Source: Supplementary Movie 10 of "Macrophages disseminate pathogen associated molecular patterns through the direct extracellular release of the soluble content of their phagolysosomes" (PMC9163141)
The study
The authors feed particles to macrophages and use live imaging to follow the compartments (phagolysosomes) that hold the swallowed material, and how cells nearby behave.

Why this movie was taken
Wild-type mouse bone marrow-derived macrophages swallowed beads (AF647SE, magenta) carrying the enzyme cellulase and tethered formylated (fMet) peptides. Human U937 cells expressing the formyl peptide receptor FPR1 and loaded with the calcium dye Fluo-4 AM (green, brighter when cytosolic calcium rises) were then added. The medium holds resorufin cellobioside, which does not cross membranes and yields fluorescent resorufin (yellow) when cellulase cuts it. Sequential confocal images; the methods give 30 s intervals. Panels: top, two brightfield views (difference not explained) and AF647SE; bottom, Fluo-4/resorufin merge, Fluo-4, resorufin. White arrows appear in the merge and resorufin panels. The clock runs from 00:00:00 to 00:08:30, apparently hh:mm:ss. No scale bar is visible in the frames supplied.

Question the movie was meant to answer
Do the yellow and green signals change over time, where, and is there any relation between them in space and time?

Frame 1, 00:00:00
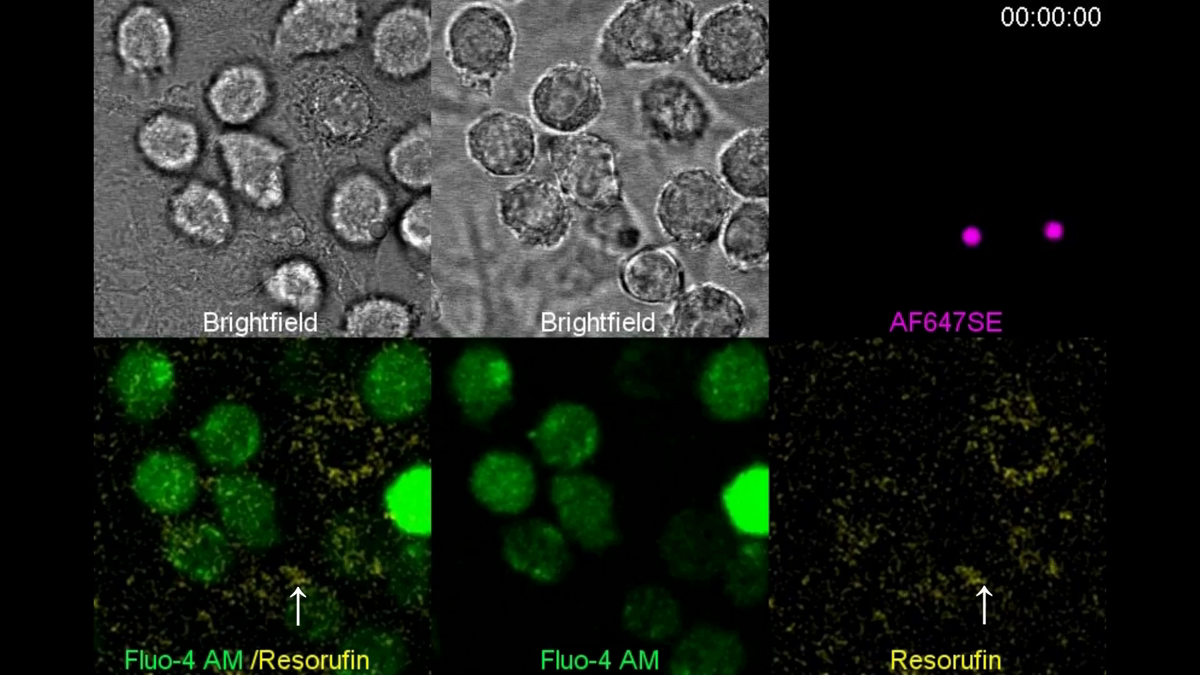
The system pairs two cell types. Mouse macrophages have swallowed beads carrying cellulase and formyl peptides into phagolysosomes, where proteases can cut tethered peptides and proteins loose. Around them sit human U937 cells, whose FPR1 normally signals through Gi and phospholipase C to release calcium from internal stores, brightening Fluo-4. Because resorufin cellobioside cannot cross membranes, cellulase sealed inside a phagolysosome should not meet it. Resorufin therefore tests whether phagosomal enzyme meets the medium, and Fluo-4 tests whether neighbours sense a signal, perhaps the freed peptides.

At the start, the system looks largely contained. Two AF647SE beads are in view, and the arrowed one lies in a thin, spread region between rounder cells, probably part of a flattened macrophage. Resorufin signal there is only a faint patch, no stronger than the granular ring around a dark centre in a Fluo-4-negative cell, probably a macrophage whose nucleus excludes weak background fluorescence. The rounded, Fluo-4-loaded U937 cells are mostly dim, though unevenly so. One is already saturated beside the field edge and another has a local bright spot, so calcium or dye loading differs before any clear resorufin rise. A single frame cannot separate these, so each cell needs comparing with its own baseline.

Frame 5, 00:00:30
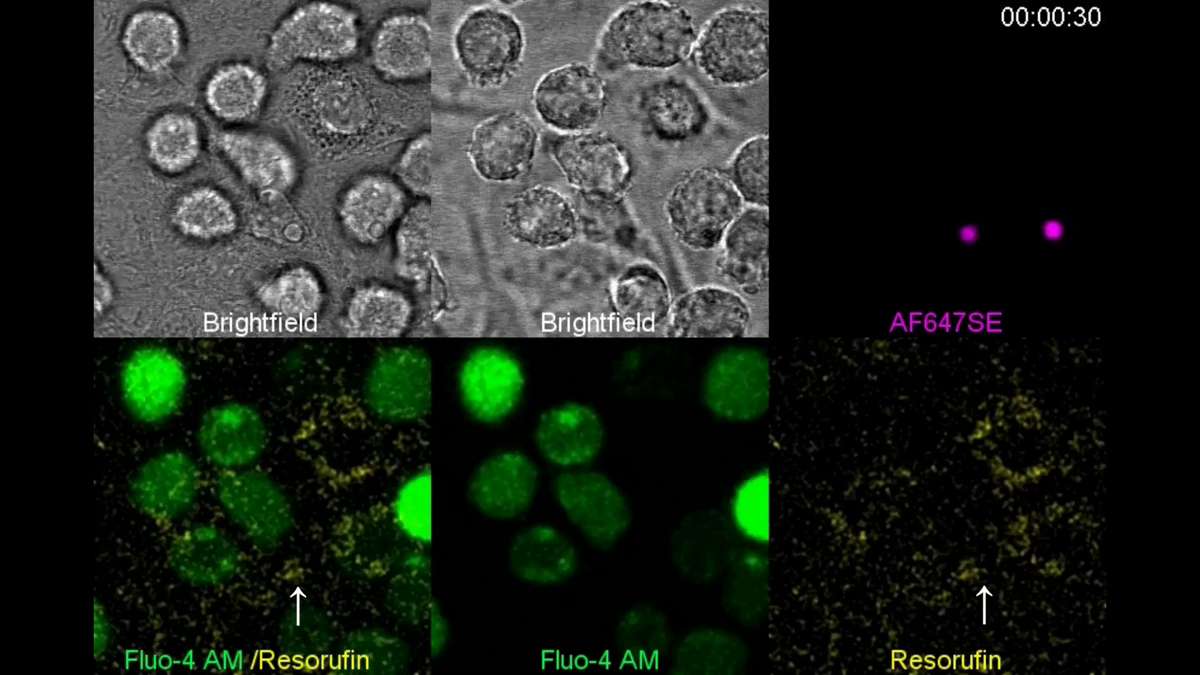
One U937 cell, well away from the arrowed bead, has raised its cytosolic calcium: the cell that began with a local bright spot now shines with Fluo-4 throughout. Dye loading could hardly change that much in 30 s, so stores have probably released calcium that spread through the cytosol, perhaps with entry from outside. The same cell has drawn in its ragged trailing edge and rounded up, though calcium need not have driven that.

The resorufin patch at the arrowed bead stays faint, so this calcium rise has no detectable link to cellulase meeting its substrate there. U937 cells closer to that bead remain dim, one with a small bright spot. Spontaneous activity, contact or a ligand from elsewhere could explain the distant response. The spread cell portion around the arrowed bead now shows a clearer, folded margin beside a U937 cell, suggesting membrane movement or a small focus shift, without evidence of leakage.

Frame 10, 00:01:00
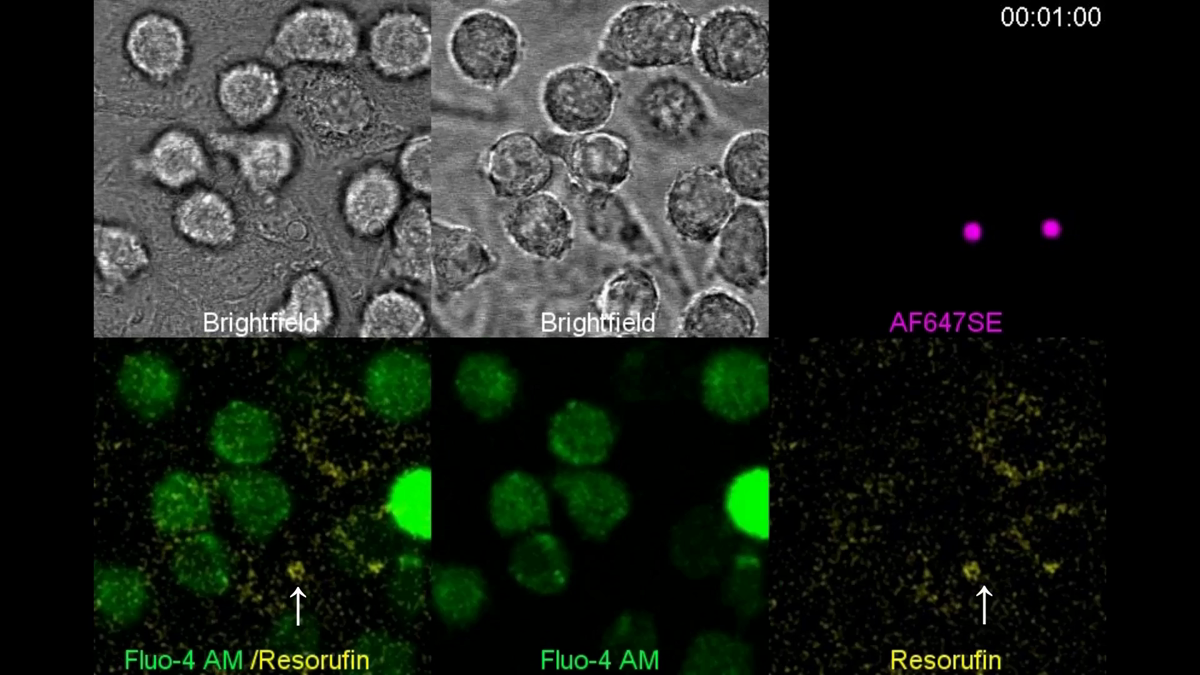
The U937 cell distant from the arrowed bead has ended its calcium transient: its Fluo-4 signal has fallen back close to that of its neighbours within 30 s. SERCA pumps refilling stores and plasma-membrane pumps exporting calcium probably cleared it, so this was a brief pulse rather than uneven dye loading. The cell at the field edge stays saturated, which suggests sustained calcium, heavy loading or damage.

Resorufin has gathered into a small, ring-like spot at the arrowed bead, with a fainter one at the second bead. Cellulase may be starting to meet substrate there, but the arrowed bead's AF647SE also brightened, so better focus could contribute.

Nearby U937 cells remain dim, so no calcium response accompanies this local signal. They are still motile: the elongated cell that overlapped the arrowed bead's spread host has rounded and drawn away, touching its neighbours, and another U937 cell has moved into view. None of this yet shows directed migration toward the bead.

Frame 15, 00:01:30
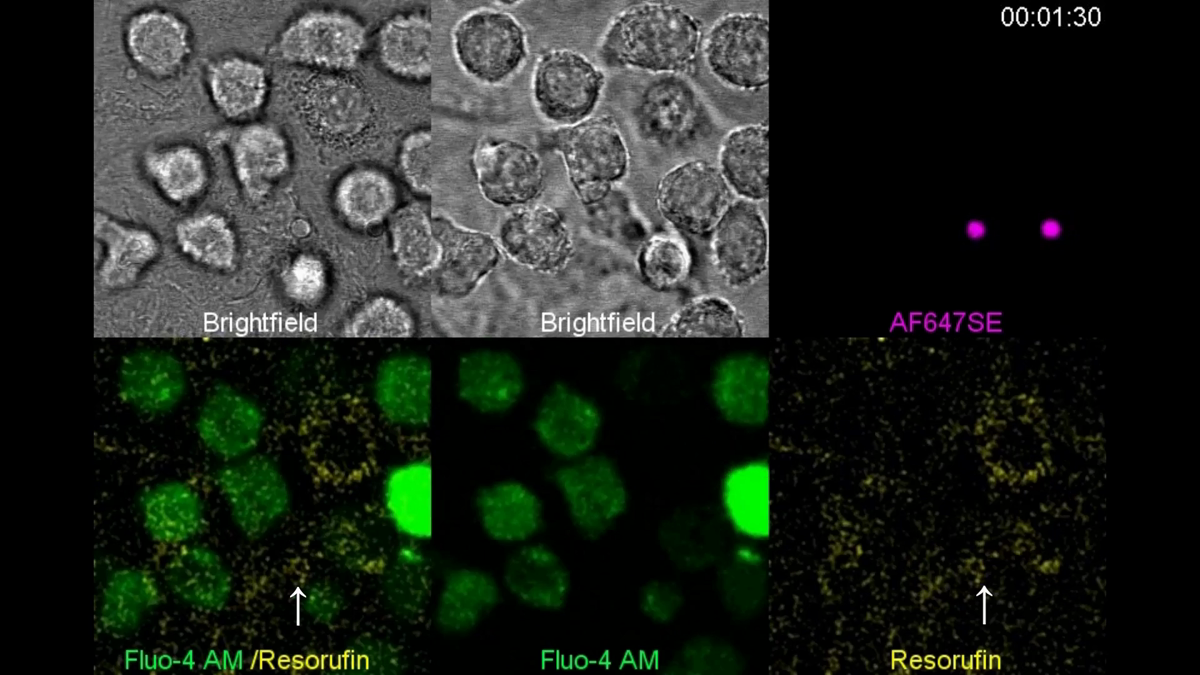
The contact between phagosomal cellulase and its substrate has not built up. The small resorufin ring at the arrowed bead has dispersed into faint, grainy signal, while the bead's AF647SE stays bright, so loss of focus is an unlikely cause. Any product made there may have diffused away, because free resorufin is small, or the ring may have been near the noise. The earlier hint that cellulase was starting to meet substrate is therefore weakened.

The U937 cells keep remodelling without a matching calcium response. One near the arrowed bead has shifted closer and contracted from an elongated shape into a compact, refractile ball, probably through cortical actomyosin tension and loss of adhesion. Its Fluo-4 stays dim, so no calcium rise is detected at this sampling. Farther away, another U937 cell has pushed out broad protrusions, and two touching cells have separated. Motility at this stage therefore looks like general amoeboid activity, with one step toward the bead too little to show chemotaxis.

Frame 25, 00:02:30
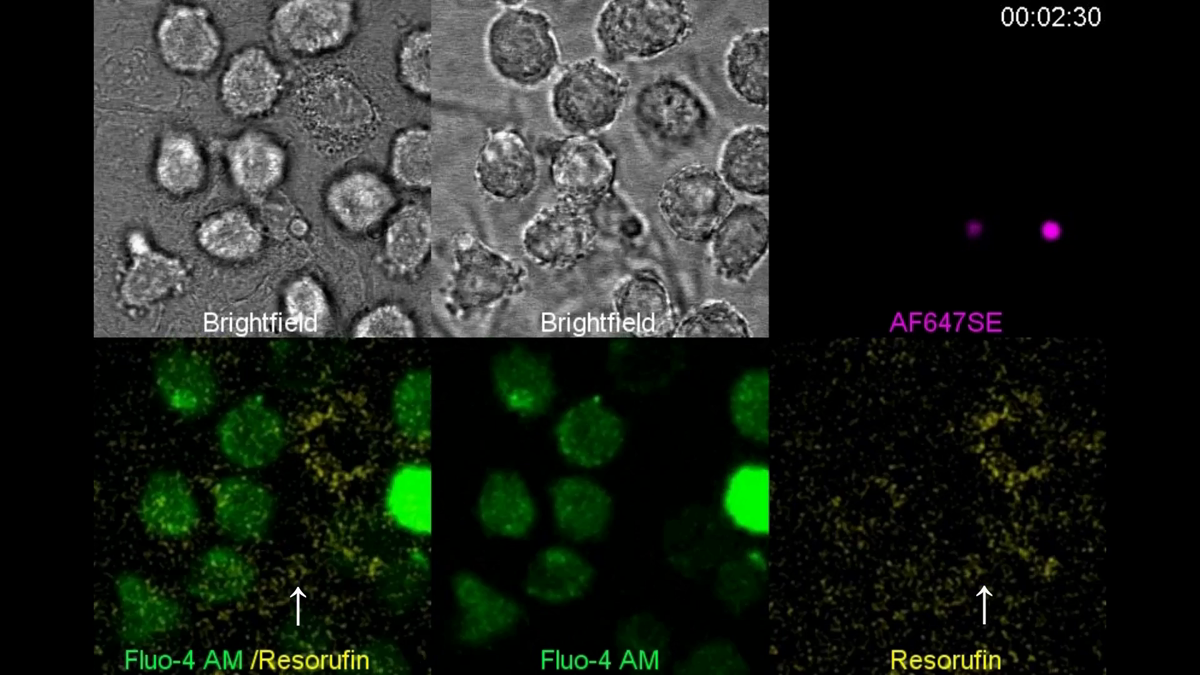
The phagolysosome holding the arrowed bead is changing without a detectable calcium response nearby. Its AF647SE dims slightly by 00:02:00 and falls to a faint trace by 00:02:30, while the second bead stays bright, which argues against a whole-field focus change. The bead itself remains in place in brightfield, so it has not been expelled. Either the host has shifted it vertically, which its earlier brightening makes plausible, or labelled material has been stripped from it, perhaps by proteases. Resorufin showed only a few brighter specks there at 00:02:00 and is grainy again, so this gives no firm evidence that cellulase has met its substrate.

The U937 cell that had balled up beside this bead has elongated and moved away, while another has moved up to the host's folded margin, so movement still has no common direction. Farther off, a spread U937 cell has drawn in its forked protrusions, leaving a rounded knob. Small Fluo-4 spots persist in some cells, without spreading into a whole-cell transient.

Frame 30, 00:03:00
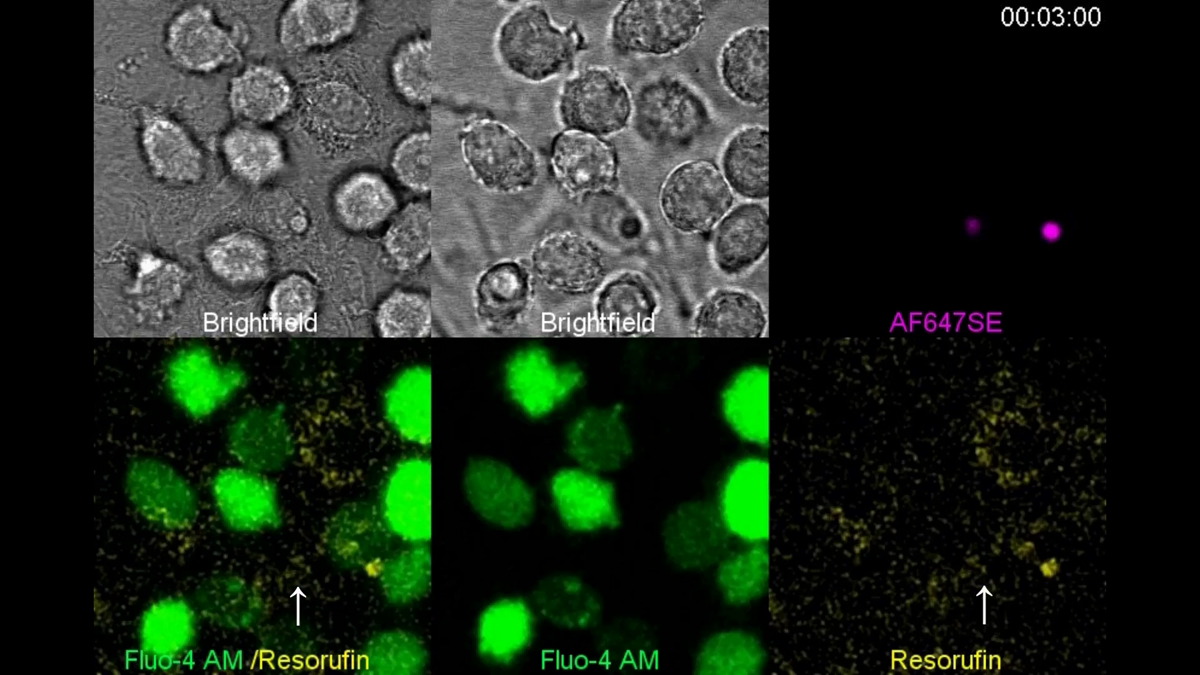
Most U937 cells in view have raised cytosolic calcium together, the first multicellular response in this movie. Seven of the eleven that can be followed show Fluo-4 about three to five times their own earlier level, including both cells that border the second bead, the cell beside the arrowed bead's host and the cell that fired alone at 00:00:30, so that first pulse did not leave it refractory. One of the two bordering the second bead still looks dim beside its neighbours only because it began so dim; it has risen about fourfold. Near-synchrony in cells up to about four cell diameters from that bead, not all touching, suggests a shared diffusible cue, perhaps fMet peptide acting through FPR1. A small peptide could cross this field within one 30 s interval, so little trace of a gradient need survive. Three cells show little or no rise, as does one close to the arrowed bead, perhaps from differences in receptor level or refractoriness.

Resorufin has doubled into a compact spot at the second bead, with a fainter patch nearby, while AF647SE there is steady, so focus does not explain it. Saturated Fluo-4 cells show no matching resorufin signal, which argues against bleed-through. Cellulase is probably meeting its substrate in that phagolysosome, yet both signals appear within the same interval, so order and cause stay open. The arrowed bead shows no rise, but its AF647SE is at its faintest, so resorufin there could be missed.

The forked U937 cell has contracted into a ball as its calcium rose, and another responder has extended a side protrusion.

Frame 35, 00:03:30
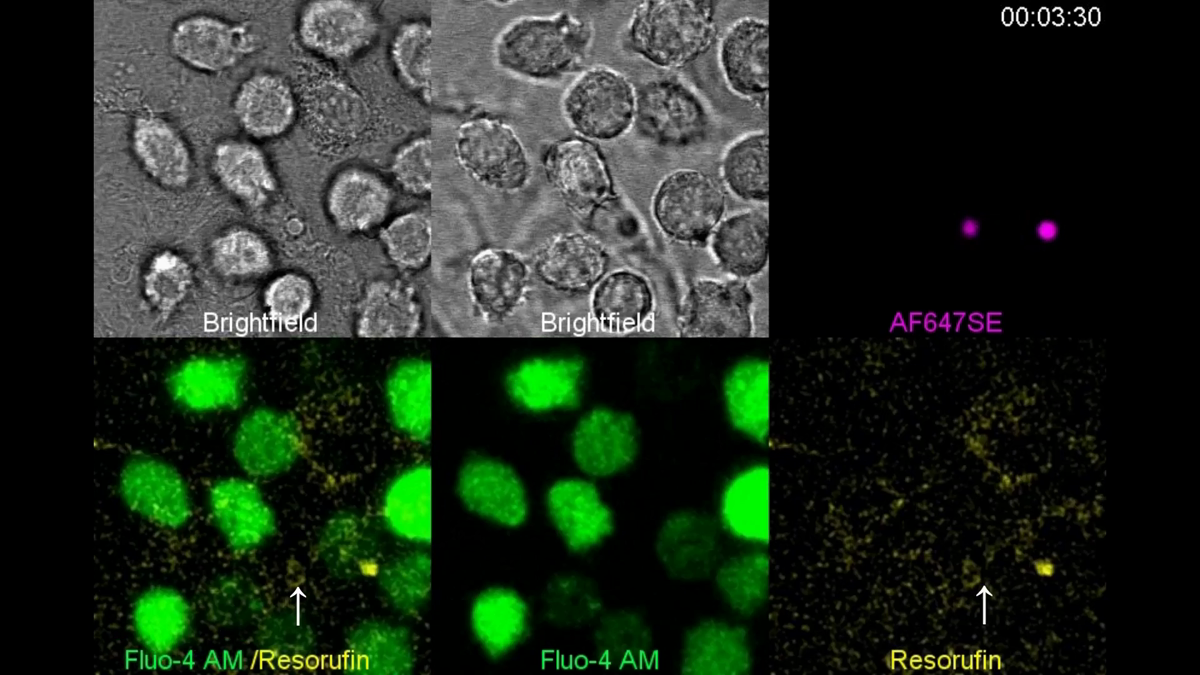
The calcium response is spreading to more U937 cells while its first responders hold on. The two cells that had barely brightened, one beside the Fluo-4-negative macrophage and one farther out, now stand at about twice their own earlier level, and a dim cell below the arrowed bead's host joins them. Earlier responders have dimmed only slightly or stay too bright to rank, unlike the lone pulse that ended within 30 s. In fMLF-stimulated U937 cells, store release is followed by a phase that depends on calcium entry (PMC4587941), and such entry could hold the signal here.

Staggered onsets suit a shared cue met at different thresholds. Both cells that border the second bead, and the next nearest, were among the first to respond, as a source there would predict. Farther out the order breaks down: two of the most distant cells also fired at once, nearer ones lagged, and one cell beside the arrowed bead still has not responded.

Resorufin has brightened and tightened at the second bead, so its product is still accumulating there. The arrowed bead shows only a faint ring, near noise, although its AF647SE has partly recovered. Vertical movement now explains the earlier dimming better than stripping of its label.

A calcium-high cell beside the arrowed bead has elongated, with a pointed end toward it, though this could be a retracting tail.

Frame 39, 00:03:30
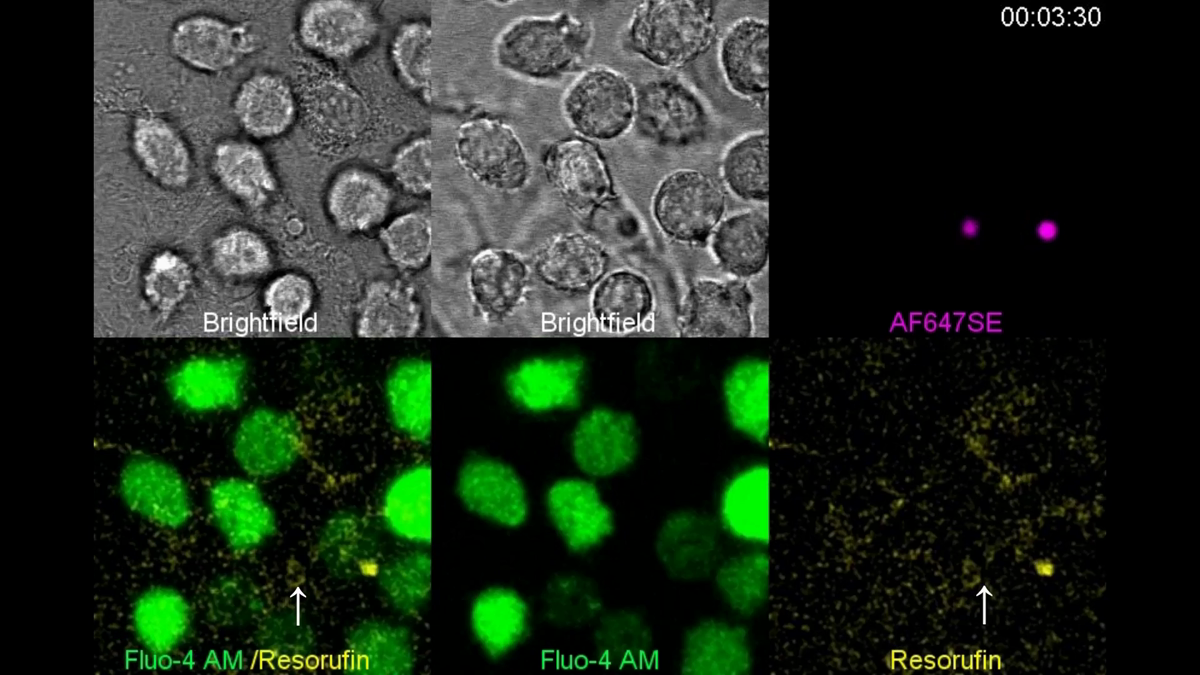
The system has not visibly changed, because the clock still reads 00:03:30 and this is the same recorded moment. The unchanged U937 calcium signals and resorufin spot therefore give no new evidence that the response is sustained or that cellulase is still active.

One point is worth fixing from this moment: the second bead lies where two U937 cells meet, and both have responded. One shines clearly and the other only modestly, yet each stands nearly fourfold above its own resting Fluo-4, so their difference in brightness mostly reflects dye content or focal position and not sensitivity to the cue. The cell that truly fails to respond lies beside the arrowed bead's host, no farther from the second bead than several responders, which points to a difference in receptor level or refractoriness. Resorufin remains confined to the second bead, with only a near-noise ring at the arrowed one, so the widespread calcium response cannot be traced to leakage from the arrowed phagolysosome.

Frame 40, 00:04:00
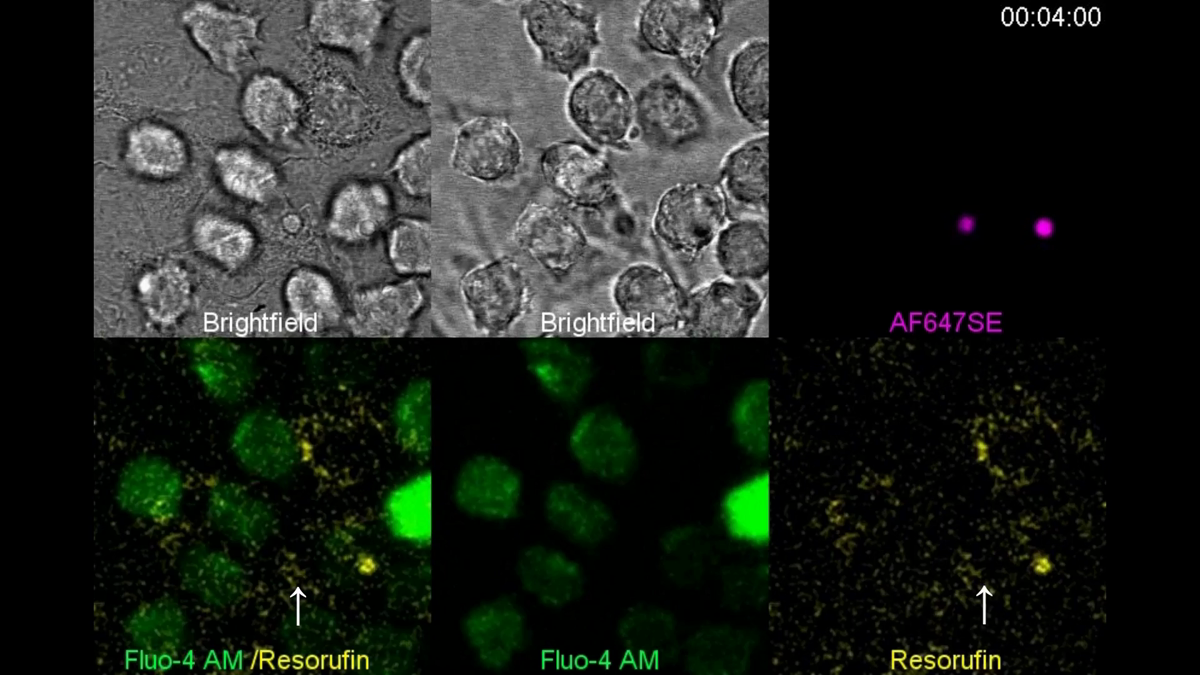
The U937 cells are ending their shared calcium response: all the bright responders that can be measured, touching or apart, lose Fluo-4 signal together within 30 s. The response was therefore a pulse of about a minute, longer than the first lone transient but not the sustained state suggested earlier. Pumps have probably outpaced release and entry, through FPR1 desensitisation, store depletion or dilution of a cue. Several responders now sit below their own level before the pulse, down to about half in two cells near the second bead, while the one non-responder does not. Overshooting calcium removal, dye loss or flattening of the cells could each do that. The saturated edge cell may have followed in part, since its saturated core shrinks, but it is too bright on this display to report the pulse.

Resorufin stays near its peak at the second bead although both adjoining U937 cells are now dim, so product there does not by itself mean that the cue persists. The signal cannot separate continuing cellulase activity from product already made and retained. The arrowed bead has only diffuse grain. A brighter resorufin patch on the Fluo-4-negative macrophage's granular rim has no AF647SE bead, so it may be stored product, autofluorescence or flicker.

As calcium falls, several U937 cells become angular and spread, including one pushing out protrusions. The cell beside the arrowed bead has shortened its pointed end, favouring a retracting tail over chemotaxis.

